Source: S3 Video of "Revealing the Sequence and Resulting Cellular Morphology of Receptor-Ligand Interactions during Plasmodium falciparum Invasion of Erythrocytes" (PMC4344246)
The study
The authors film live Plasmodium falciparum merozoites, the blood-stage form that infects red blood cells (erythrocytes), and block individual parasite-host binding interactions to see how the behaviour of parasite and host cell changes.

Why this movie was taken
It is the example for strain W2mef in a baseline comparison of four parasite lines (3D7, D10, W2mef and W2mef lacking EBA175), without inhibitors. W2mef relies mainly on the ligand EBA175. Late-stage schizonts (mature infected cells that rupture to release merozoites) were watched in a settled layer of human erythrocytes at 37°C and filmed around rupture. Single panel, transmitted-light (brightfield) greyscale, no fluorescent marker. Caption rate 4 frames per second; the printed clock, apparently minutes:seconds, reads 00:10 in the first usable frame and 01:30 in the last. No scale bar is visible in these frames. Other videos in the series carry arrows or event labels; whether this one does is unsure.

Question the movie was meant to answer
After release, how do untreated W2mef merozoites interact with surrounding erythrocytes, what happens to the shape of the contacted cells, and with what timing?

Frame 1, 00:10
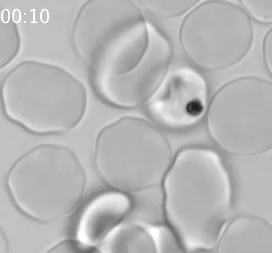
A mature *P. falciparum* schizont sits among uninfected erythrocytes, still holding its brood of merozoites. Its compact dark body is hemozoin, the crystallised haem left from digested haemoglobin, gathered into one spot as expected at the end of the cycle. The rest of the cell is bright and uneven, consistent with packed daughter parasites, though I cannot count individual merozoites. Its outline is unbroken but still slightly angular, with a flat side against a neighbouring erythrocyte, and no free merozoites are visible around it, so egress has not yet happened. It probably is close, since filming was timed around rupture.

In other work, released merozoites have only minutes to invade. Adhesins of the EBA and Rh families grip the host surface, and this phase often deforms the erythrocyte; Rh5 then engages basigin, AMA1 and RON2 form a tight junction, and an actin-myosin motor drives entry. The host often turns spiky (echinocytosis) afterwards, then recovers. W2mef leans on EBA175, which binds sialic acid on glycophorin A, so this untreated run shows what that route achieves unblocked.

The neighbouring erythrocytes, several close to or touching the schizont, are within easy reach. Most are smooth discs, but some are already folded, tilted or wavy-edged, so those shapes cannot be credited to merozoites later.

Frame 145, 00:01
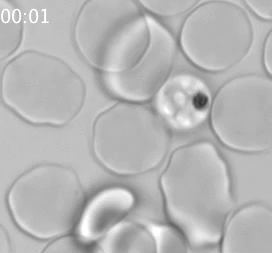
The schizont appears to be in its last moments before egress. The clock counts down, from 00:10 to 00:01, presumably to rupture. The infected cell, at first angular and flattened against its neighbour, rounds up, and over the last three seconds its outlined area shrinks by roughly an eighth. Its contents resolve late, mostly after 00:04, from a smooth bright mass with a grey patch into separate bright bodies, probably individual merozoites, around the hemozoin.

In other work, a kinase (PKG) triggers release of the protease SUB1 (PMC3649973), the vacuole rounds up and breaks first, and the host membrane is then perforated and opens (PMC11731718). The rounding, the loosening brood and the fading grey patch, perhaps residual host cytosol, fit that sequence, but rotation or refocusing could contribute, and brightfield cannot show which membrane has broken.

The outline still holds and no merozoite is free. The neighbours drift and flex, so this is baseline motion, not a response to invasion.

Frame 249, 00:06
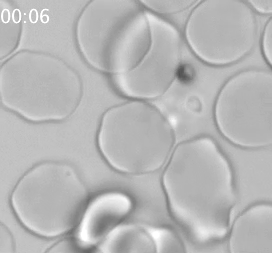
The schizont has ruptured. The clock reaches 00:00 as the infected cell's outline breaks up around several bright merozoites, then counts up, confirming that zero marks egress. The collapse is abrupt: the brood loosens inside a fading outline, and within about half a second the compact cell is gone, leaving a diffuse haze and a loose hemozoin clump, probably still in its residual body, which drifts until it lies beside the overlapping erythrocytes.

Such sudden dispersal suggests release of stored mechanical tension rather than parasites crawling out. In other work, the opened host membrane curls and buckles, helping to scatter the merozoites (PMC11731718); that curling is not resolved here.

Few merozoites can be followed, and most are probably out of focus. One bright body in the gap becomes a faint ring by 00:05–00:06, so it could be a merozoite changing focus or a membrane remnant. Another, probably a merozoite, lies at the edge of the erythrocyte just below the rupture site by 00:06. That cell shows no clear indentation, so this is possible first contact, with attachment unproven.

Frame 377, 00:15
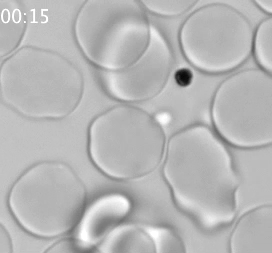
A merozoite now deforms the erythrocyte just below the rupture site, the first clear host response in this movie. The parasite overlaps that cell's edge at 00:08, sits just off it at 00:09–00:10, returns by 00:12 and at once dents the rim. By 00:13 the membrane is pulled into a deep, sharply creased notch around it. The notch shallows during 00:14 and the outline is smooth again by 00:15, with the parasite still at the edge. The response lasts about two seconds, stays at the contact site and involves the rim itself, so it goes beyond baseline flexing or a focus change. It probably reflects EBA/Rh adhesins gripping while the parasite's motor pulls; in other work, merozoites without a working motor cause no such deformation (PMC6030552). The rapid recovery fits an elastic spectrin skeleton, and neither a tight junction nor entry is visible.

The faint ring I left undecided sharpens into a bright oval by 00:09, so it was probably a merozoite out of focus. By about 00:13 it lies where the erythrocyte across the gap and the wavy-edged erythrocyte nearly meet, then fades, probably leaving focus; neither cell is clearly indented.

The hemozoin, compact and dark again, drifts passively, probably settling in its residual body.

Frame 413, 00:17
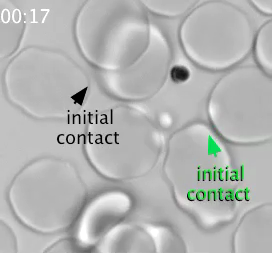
The merozoite that has just deformed the erythrocyte below the rupture site now lets go of it, so that deformation did not lead to commitment there. The bright body stretches away from the rim at about 00:15–00:16 and by 00:17 a rounded merozoite sits clear of it. The rim remains smooth and unindented. A blurred bright body appears over the same cell just inside its edge from 00:16, and another faint one lies where it meets the overlapping pair. These are probably further merozoites above or below focus, or one that parted from the first while they overlapped, rather than folds of the host. Weak, reversible binding of this kind lets a parasite sample several surfaces before its junction proteins engage.

The authors now label two initial contacts. The first, at 00:16, points to the left margin of the lower of the overlapping erythrocytes, where I cannot resolve a merozoite. The second, just before 00:17, points to where the blunt end of the wavy-edged erythrocyte meets the cell across the gap. A second merozoite has come back into view there and merges with the margin of the cell across the gap as a bright patch, so which of the two cells it holds is not yet clear. Neither labelled host deforms yet.

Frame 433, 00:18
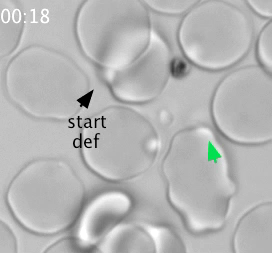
A second erythrocyte, the lower of the overlapping pair, now starts to deform, within about two seconds of its labelled contact. Its smooth left margin buckles into a sharp notch with a bright fold during 00:18, just after the authors' "start def" appears; the notch then softens but persists. A merozoite is probably pulling on or being wrapped by the membrane through EBA175-led adhesion, though I cannot separate it from the fold.

The erythrocyte below the rupture site keeps an even rim. The bright body near its edge sharpens, so a merozoite probably lies on or under that cell without deforming it. The separate merozoite just outside fades to a faint body as it leaves focus. It stays beside the cell rather than entering.

At the second contact, the bright patch on the cell across the gap disappears and a bright point appears at the blunt end of the wavy erythrocyte, under the authors' arrow. The parasite is therefore probably held by the wavy cell, though no membrane there buckles. The wavy cell's side bulge had been covered by the label; it was uneven before egress, so the bulge need not be a response.

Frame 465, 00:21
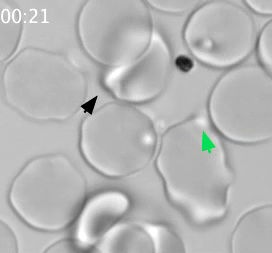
The lower of the overlapping erythrocytes is being deformed in pulses. Its notch relaxes almost completely during 00:19, re-forms at 00:20 and by 00:21 becomes a bright fold running across the cell with a pointed margin. This suggests a merozoite repeatedly gripping and pulling through EBA175-led adhesion, with the spectrin skeleton springing back between pulls. The parasite itself remains hidden in the fold.

A third cell, beside the hemozoin, now responds too. The bright spot near its rim becomes a pucker with radiating creases at 00:19, then a small pit around a bright body, probably a merozoite pressing on its face.

The second arrow follows the blunt end of the wavy erythrocyte, so that is the labelled host. A probable merozoite stands out there at 00:20, and the blunt end sharpens by 00:21.

On the cell below the rupture site, the bright body now lies just inside a smooth rim; it may be above, below or within the cell, so entry is unproven.

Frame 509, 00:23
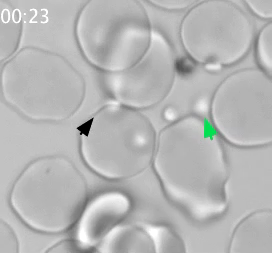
The most strongly deformed erythrocyte, the lower of the overlapping pair, is relaxing as its merozoite becomes visible. From 00:22 the long fold shortens, and a small bright body, probably the parasite, separates from its lower end and moves along the rim. By 00:23 the margin is nearly round, and the body sits where this cell meets the erythrocyte below. The pull has probably eased while adhesion persists, letting the spectrin skeleton recoil. Refocusing, evident in the blurred hemozoin, may exaggerate the fading. It may touch both cells; no entry is visible.

On the cell beside the hemozoin, the merozoite and its pit move together from the face to the rim, ending as a flattened bright body over a small dark dimple. That fits parasite motility on an adhesive surface, or the cell rolling with it attached.

The wavy erythrocyte's tip rounds again, with its merozoite now slightly off it, suggesting weak contact. Another probable merozoite leaves the crevice beside that cell and drifts into the gap, apparently unattached.

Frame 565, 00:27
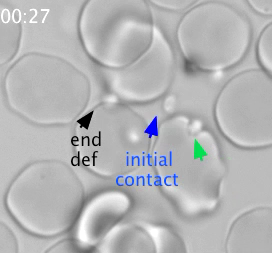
The wavy erythrocyte begins its strong response, about nine seconds after the labelled contact at 00:17. Its merozoite still sits just off the blunt end at 00:25. By 00:26 the parasite lies in a sharp notch between raised bright lips, matching "start def", and by 00:27 the puckering has spread along that end. The parasite has probably re-engaged EBA175-led adhesion and is now pulling or being wrapped, so the loose contact I called weak was not a failed encounter.

The lower overlapping erythrocyte finishes recoiling, labelled "end def" at 00:27, giving roughly nine seconds of pulsed deformation. Its merozoite stays wedged against the cell below, so adhesion probably outlasts the pull. In other work, tight-junction formation and entry follow this stage; neither is visible yet.

The cell beside the hemozoin loses its dimple by 00:25, and its parasite ends outside a smooth rim, arguing against entry there. The drifting merozoite nears the overlapping cell and is labelled "initial contact", though its intended host is ambiguous.

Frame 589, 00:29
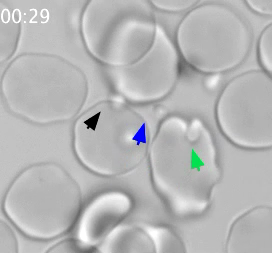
The wavy erythrocyte is now being deformed most strongly: its merozoite sinks from the level of the margin into a deep, narrow cleft. By 00:29 the parasite appears as an oval body between two rounded lobes, and the scattered puckers have merged into this one fold. EBA175-led adhesion has probably spread over more of the parasite, so motor pulling and membrane wrapping reinforce each other. The cleft still looks open to the outside, so this is deep deformation, not proven entry.

The drifting merozoite slips into the crevice between the wavy cell and the erythrocyte below the rupture site, brightening and fading as it tumbles or changes focus. Neither margin buckles there, so its contact is still non-deforming and its host undecided.

The parasite beside the hemozoin moves clear of its host's smooth rim, indicating a reversible encounter. By contrast, the "end def" merozoite stays wedged between the same two cells, with no entry visible.

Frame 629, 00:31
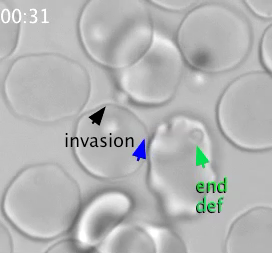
The wavy erythrocyte is now being deformed by two merozoites at once. The drifting one settles on its shoulder, which buckles immediately ("start def", 00:29), so this cell was the undecided host, engaged about two seconds after labelled contact. By 00:30 folds crowd that whole end, probably because both parasites pull on, and are wrapped by, one continuous spectrin-backed membrane.

The earlier merozoite's deep cleft then collapses into a curled fold beside a faint ring within the cell's outline, labelled "end def" at 00:31 after about five seconds. The ring is probably the parasite, deeply wrapped or seen through the membrane; entry is unproven. The second parasite's small notches persist.

The authors mark "invasion" at 00:30 for the wedged merozoite, about three seconds after its own "end def". It still looks outside the smooth rim of the overlapping cell, so the label probably marks the start of entry, perhaps with the AMA1–RON2 junction forming, after strong deformation has ended.

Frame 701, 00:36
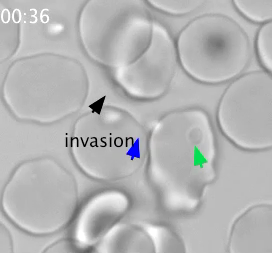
The wedged merozoite is probably entering the lower overlapping erythrocyte. That host flexes or tilts briefly at 00:32–00:33, when a bright edge and a dark band cross its far half, and this seems to free the parasite from the cell below. The parasite then protrudes from the host's rim as a small rounded body at 00:34, shrinks into the margin at 00:35 and is no longer distinct outside it by 00:36, about six seconds after "invasion" was labelled. The rim around it is only slightly pinched, consistent with the actin-myosin motor drawing the parasite through an AMA1–RON2 junction without another large deformation at the contact. Rotation of the cell could also hide it.

The wavy erythrocyte recoils quickly: its crowded folds smooth out by 00:32, leaving a notch at the second merozoite that flattens toward "end def" at 00:34, about five seconds after onset. That parasite stays as a bright spot at the shoulder, so adhesion outlasts deformation again. The first parasite's ring persists as a clearer circle inside the relaxed outline. This is compatible with internalisation, but a parasite above or below the cell would look similar.

The merozoite beside the hemozoin fades without deforming its former host. Another comes into focus in open fluid beyond the left-hand cell from 00:34, touching no erythrocyte.

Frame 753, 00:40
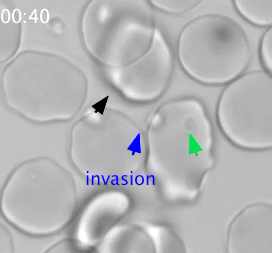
The second merozoite on the wavy erythrocyte now appears to begin entering, about six seconds after its deformation ended. Its bright body lies on the shoulder's margin at 00:36, shifts inward by 00:38 and by 00:40 is a rounded body with a dark edge just inside a continuous rim, as a second "invasion" label appears. The host does not buckle again, which fits motor-driven entry through an AMA1–RON2 junction after the pulling phase; cell rolling could mimic part of the shift. The same delayed, quiet sequence occurred in the lower overlapping erythrocyte, where no merozoite re-emerges.

The first parasite's ring keeps its place inside the wavy cell but fades to a dim spot, probably through refocusing, so its internalisation remains likely but unproven.

The bright body on the cell below the rupture site slides from inside the outline to the rim, suggesting a surface-bound merozoite rather than an internalised one. A bright spot, possibly another merozoite, appears over the upper overlapping cell without deforming it.

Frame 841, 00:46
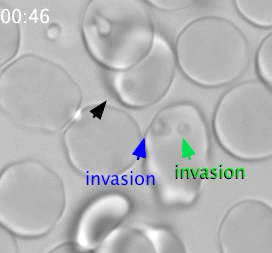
The wavy erythrocyte now appears to be taking in both merozoites. The second parasite changes from a bright body at the rim to a dim ring inside a continuous outline by 00:45–00:46, beside the first parasite's similar ring. The first receives its "invasion" label only at 00:41, ten seconds after "end def", so its earlier ring was probably a wrapped or surface parasite rather than an internalised one. Motor-driven entry, with a vacuole forming around each parasite, fits this quiet phase, though refocusing contributes to the dimming. The host's side bulge smooths and no spikes appear, so echinocytosis has not begun.

A small dark spot emerges just inside the lower overlapping cell's rim from 00:41 and persists, supporting internalisation of its wedged parasite.

The upper overlapping cell's bright spot becomes a knob with radiating creases by 00:46, probably a new merozoite-driven deformation. Another bright body, probably a merozoite, slides along the cell below the rupture site into its contact with the left-hand erythrocyte, possibly adhering to both.

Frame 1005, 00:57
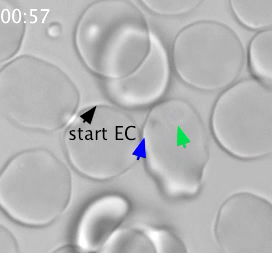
The lower overlapping erythrocyte is labelled as entering echinocytosis ("start EC") at 00:57, about 27 seconds after its invasion label. Its bright, thickened rim, first confined to one side, spreads around most of the cell by 00:53. No spikes stand out, so the host may at most be rounding toward a fuller shape, and tilt or refocusing could brighten the rim too. In other work, the host cell starts to become more spherical as soon as membrane is lost to the new vacuole, while blocking the Gardos potassium channel did not prevent echinocytosis (PMC8206130), so simple salt and water loss is a doubtful cause. A dark spot near the rim persists, consistent with an internalised parasite. The label alone would not prove entry, because merozoites without a working motor can trigger echinocytosis from outside (PMC6030552).

The wavy erythrocyte's two parasite rings dim from about 00:53 and are barely visible by 00:57, probably as the parasites settle out of focus. Its lower margins grow more scalloped, but they were uneven before egress, so this may not be echinocytosis.

The creases on the upper overlapping cell are largely gone by 00:47, leaving a bright body: a brief, recoverable deformation. The probable merozoite between the left-hand cell and its neighbour stays wedged without deforming either.

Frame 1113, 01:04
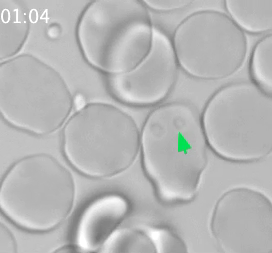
The wavy erythrocyte is now very probably carrying two internalised merozoites. One ring sharpens by 00:59 and the second by 01:01, and both then keep their positions inside an unbroken rim, so their earlier disappearance was a focus effect, not loss. Each is probably a parasite in its new vacuole, although brightfield cannot show the vacuole membrane. The host's scalloped end hardly changes, so it has not begun clear echinocytosis.

The lower overlapping cell keeps its dark spot, supporting internalisation, but forms no spikes about seven seconds after "start EC". Its bright rim thins on one side by 01:01, so I probably over-read that rim as membrane curvature; tilt explains much of it.

The merozoite between the left-hand erythrocyte and its neighbour crosses onto that neighbour's face at 00:59, then returns to the rim and projects outside it as an oval body by 01:03. Neither cell buckles, so this looks like weak surface attachment with gliding or passive rolling, not entry.

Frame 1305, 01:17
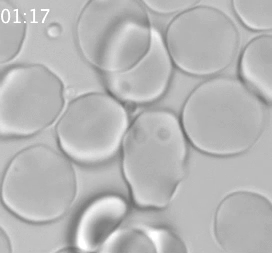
The authors now label the wavy erythrocyte, host to two probable parasites, as starting echinocytosis ("start EC") at 01:11, about 30 seconds after its two invasion labels. No spikes are visible: its scalloped end looks smoother than before, so I cannot confirm the change from shape, especially as this cell was uneven before egress. Both rings travel with the cell as it shifts, strengthening the case that two parasites are inside. The lower overlapping cell's dark spot resolves into a ring by 01:08 and persists, as expected for an internalised parasite coming into focus. Twenty seconds after its own "start EC", that host is more egg-shaped but not spiky.

Two external merozoites meanwhile deform hosts without entering. One, leaving the crevice beside the left-hand cell, presses a small cup into that cell's rim at 01:05–01:08, then returns to the gap, and the rim smooths by 01:09. Another appears on the rim of the lower overlapping cell at 01:10, shifts to the erythrocyte below the rupture site and pulls a deep notch in it at 01:12. That notch recoils by about 01:15, and the probable merozoite sits outside, in the crevice between three cells, at 01:17. These local, reversible pulls suggest adhesion and motor force without a lasting junction. The left-hand cell later becomes angular nearby, perhaps from tethering, though tilt and crowding could also explain it.

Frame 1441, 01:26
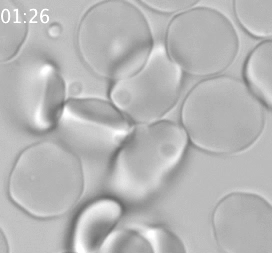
The erythrocytes around the former rupture site now move as a linked group, so the invaded cells and their neighbours are probably mechanically coupled. From 01:20 the cell below the rupture site, which has no proven parasite, tips steeply. By 01:23 the left-hand cell buckles and tilts too, while the wavy cell swings and its far end leaves focus. Merozoites adhering to two cells could pull on both, and changing shape in the invaded hosts could lever their neighbours; crowding or flow could also contribute.

The merozoite in the three-cell crevice may be involved: the adjoining rim puckers around a bright body at 01:20–01:21, so its contact is renewed rather than finished. The left-hand cell's curled dimple flattens by 01:26, and the nearby merozoite stays outside.

The lower overlapping cell keeps its parasite ring and grows pointed corners, possibly early echinocytosis or tethering to neighbours. The wavy cell develops small bumps along its sides by 01:19–01:20, which fits its recent "start EC" label but resembles its uneven outline before egress. It shows both rings until about 01:22 and only one from 01:23; the other is probably hidden by tilt.

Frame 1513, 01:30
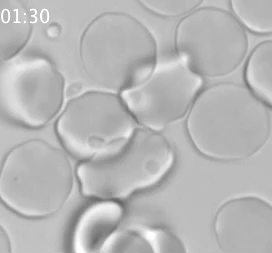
The lower overlapping erythrocyte is now visibly becoming an echinocyte, about a minute after its invasion label. Its rounded corners sharpen late in 01:26, and by 01:30 several points project from its outline, mostly away from the parasite ring, so the membrane is probably curving outward across the cell rather than being pulled at one contact. This supports the authors' "start EC" label, which I doubted while spikes were absent; attached neighbours may still stretch some corners.

The tipped cell below the rupture site falls flat within about a second, then barely changes, while the left-hand cell rights itself gradually. That abrupt recovery suggests a tether or physical jam giving way. It exposes a small oval body near the margin shared with the wavy cell, which shifts inward by 01:30. This may be the crevice merozoite or the wavy cell's hidden second parasite, so entry is unproven.

The wavy cell keeps one clear ring and shows blunt corners at its refocused far end, possibly early echinocytosis. The merozoite in the gap remains outside.

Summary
A mature *P. falciparum* schizont ruptured at 00:00, its compact outline gone within about half a second, freeing merozoites among settled erythrocytes. Three encounters on two host cells followed the full labelled sequence. Each parasite touched the host, deformed its membrane, paused while still attached, then probably entered with little further deformation at the contact. The lower overlapping cell deformed in pulses (00:18–00:27), was labelled invaded at 00:30, and grew points by 01:30. The wavy cell was deformed by two parasites (00:26–00:31 and 00:29–00:34), with invasion labelled at 00:41 and 00:40; two rings later travelled inside its outline.

In other work, adhesins and the parasite motor produce deformation (PMC6030552), Rh5 binds basigin, and an AMA1–RON2 junction carries the parasite inward. The quick recoils fit a spectrin skeleton springing back. Other merozoites bound reversibly: the cell below the rupture site was deeply notched at 00:12–00:14 and again at 01:12–01:14, recovering both times, and at least one parasite remained outside at 01:30. No molecule was visible, so EBA175's role is inferred; in the companion movie of W2mef lacking EBA175, hosts still crease strongly.

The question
Partly answered. Labelled contact came about 16–28 seconds after egress, although the first visible deformation, unlabelled, came at 00:12. In the labelled encounters deformation began about 2, 2 and 9 seconds after contact, lasted 5–9 seconds, and ended 3–10 seconds before labelled invasion. Hosts notched (00:18), wrapped the parasite in a cleft (00:29), then recoiled. Echinocytosis was labelled at 00:57 and 01:11, about 27 and 30 seconds after invasion, but clear points appear only after 01:26, in one cell. The wavy cell was misshapen before egress, so its later corners are ambiguous. Entry is inferred from parasites vanishing at the rim and later rings (00:40–01:08). One rupture and three labelled invasions cannot establish strain timing, and recovery from echinocytosis was not filmed.

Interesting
1. Two merozoites probably entered one erythrocyte, the second deforming it within 2 seconds of labelled contact, against 9 for the first. The first attack might soften the membrane, since EBA175 binding alters erythrocyte deformability (PMC5333951), or that cell may be unusually receptive. Confidence is high for double engagement, low for priming. Compare second-contact delays on attacked and untouched cells, using membrane dye and many ruptures.

2. Deformations on the cell below the rupture site, the cell beside the hemozoin (00:19–00:25) and the left-hand cell (01:05–01:08) recovered without visible entry, so deformation does not guarantee commitment. Elsewhere, parasites lacking Rh5 deform hosts but neither invade nor cause echinocytosis (PMC9712106). Moderately sure; later tilting obscures some cells. The merozoite that made the first notch may be the one that later attacked the wavy cell, but overlapping parasites at 00:16 break the track. Label RON2 or RON4, or image calcium, to see whether failed contacts stop before junction formation.

3. Invaded and neighbouring cells drew together and tilted as a group after 01:20. Bridging merozoites or shed EBA175, reported to cluster erythrocytes (PMC6305201), could link them; crowding or flow could too. Cells also fold and come together in the movie without EBA175, so EBA175 is not required. Low confidence. Compare many ruptures of both lines and neuraminidase-treated cells, measuring separation forces with optical tweezers.

